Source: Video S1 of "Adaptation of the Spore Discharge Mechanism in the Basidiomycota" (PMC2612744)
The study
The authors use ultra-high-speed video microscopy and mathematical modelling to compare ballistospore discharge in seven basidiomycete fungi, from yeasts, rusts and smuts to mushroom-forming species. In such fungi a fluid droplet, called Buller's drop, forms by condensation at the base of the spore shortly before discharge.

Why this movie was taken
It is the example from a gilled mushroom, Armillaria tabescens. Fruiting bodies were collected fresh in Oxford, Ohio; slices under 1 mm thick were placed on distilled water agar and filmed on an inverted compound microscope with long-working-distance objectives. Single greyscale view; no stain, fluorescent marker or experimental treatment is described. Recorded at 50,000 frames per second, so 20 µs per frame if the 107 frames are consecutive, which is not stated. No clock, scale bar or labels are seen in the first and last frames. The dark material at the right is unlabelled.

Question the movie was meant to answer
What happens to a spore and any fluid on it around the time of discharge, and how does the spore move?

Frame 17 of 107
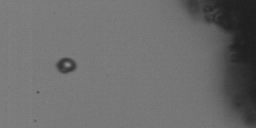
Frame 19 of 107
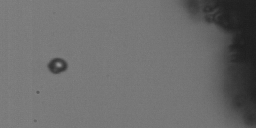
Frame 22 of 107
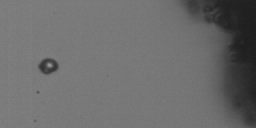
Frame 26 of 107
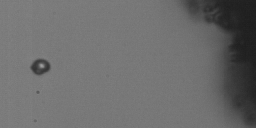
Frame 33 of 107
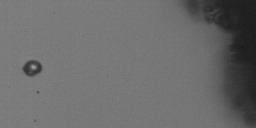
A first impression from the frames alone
A persistent bulge bounded by a notch may be Buller's fluid held as a cap instead of a complete coat. Seen in frames: once blur fades, the spore carries a rounded bulge on one leading side, with a notch behind it, a faint separate pale patch inside it and a small point beside it. The arrangement stays the same for about 60 frames. Inference: if the point is the hilar appendix, the bulge sits where merged drop and spore-face water should lie. A cap with a fixed edge would mean limited wetting, giving an off-centre load in flight and a defined volume to evaporate. The alternative is the dry spore's own contour or internal contents seen at this angle.

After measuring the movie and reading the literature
Launched mushroom spore carries its drop as bulge
After launch, the one honey-mushroom spore in this movie shows a steady rounded bulge on one side, probably the launching water drop riding along as a cap, which the authors already report for this species.

Gilled mushrooms throw their spores with a small water drop, Buller's drop, which jumps from the spore base onto the spore face. The question is whether the bulge on this flying Armillaria spore is that water, held as a cap. No dry-spore control or drying record exists here, so that water is present remains an inference, and only one launch was measured.

The bulge itself is real. Once motion blur fades, the outline has one steady concave stretch at the lower right, found in 49 of 49 frames (17-65) at two of three contour levels and 48 of 49 at the third. It is shallow: heavier smoothing turns it nearly flat, although it stays the least curved place on the outline. Other sectors are concave only in some frames, mostly beside the point. The outline swells beyond an ellipse fitted to the rest, and the swelling contains a separate pale patch, about 20 grey levels brighter than its rim. Between frames 26 and 65 the outline varies by only about 0.1 pixel. After frame 65 the image edge cuts the spore.

The water reading is the best supported, at about 83%. Before launch a small bright spot sits at the spore base, and it vanishes between frames 6 and 7, when the spore leaves. Its distance from the spore centre suits the published drop and spore sizes, on an inferred scale. The attached spore shows no shoulder on its visible free margin. Against this, the attached spore also has a pale interior and a tapered, faintly concave base, so a dry spore seen at another angle could mimic part of the pattern. I could not measure the cap's volume, since the fits were unstable. A steady shape for a millisecond fits both wall and water.

The rust movie cannot test it, because its flying spore is out of focus.

The source paper already says it: in this species the drop flips onto the spore and is carried 'as a discrete hemisphere during the launch'. Figure 1c arrows the lobe, and Figure S1 draws a one-sided cap in flight. A later paper says the fluid travels with the spore and then evaporates (PMC4624964). The paper's surface-energy supplement was not available.

What remains is a small extension: in this launch the shape stays fixed for about 0.8 ms if frames are consecutive, as the smooth slowing suggests. Limited wetting or a pinned edge would explain that, but neither was tested. I score it low.

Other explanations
1. Dry spore contour (shoulder or tapered base seen obliquely) with internal contents: about 0.14. For: an unchanging outline is expected; the attached spore has a pale interior area and a tapered, faintly concave base. Against: no shoulder on the visible free margin before launch, and the Figure 1c sequence. Persistence does not separate wall from water, because about 1 ms is too short for much drying in humid air (estimate).
2. Blur, compression or focus artefact: about 0.01. Against: the feature sharpens as the spore slows and keeps its shape while crossing the pixel grid.
3. Adhering particle or second spore: about 0.02. Against: a single body leaves and none is seen attached beforehand.

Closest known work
PMC2612744 (opened), nearest: same species and method, same conclusion in words and in Figure 1c. Left as new: only the measured constancy of the outline over frames 26-65.
PMC4624964 (opened, passages): fluid is carried with basidiospores and evaporates once airborne; drops re-form on the hilar appendix and adaxial face in humid air, and shrink to a thin film before drying. Other species, no in-flight shape.
PMC5267591 (not opened; abstract): drop fuses with an adaxial liquid film.
PMC2528943 (not opened; abstract): other fungal discharge mechanisms.

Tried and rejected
- Cap volume from ellipse or circle fits: excess varied from about 1.2 to 2.7 px with the excluded arc, and the circle was too large.
- First pale-patch search returned background peaks; replaced by fixed-position contrast, which reads near zero in blurred frames 15-16.
- First concavity test skipped part of the outline; redone over all angles, three levels and two smoothings, where the notch proved weak under heavy smoothing.
- Convex-hull loss: too near pixel noise.
- S2 as a repeat: out of focus.
- Attached spores at the top of the frame as dry controls: unresolved against dark tissue.
- Persistence as a test of water versus wall: both predict no change in about 1 ms.

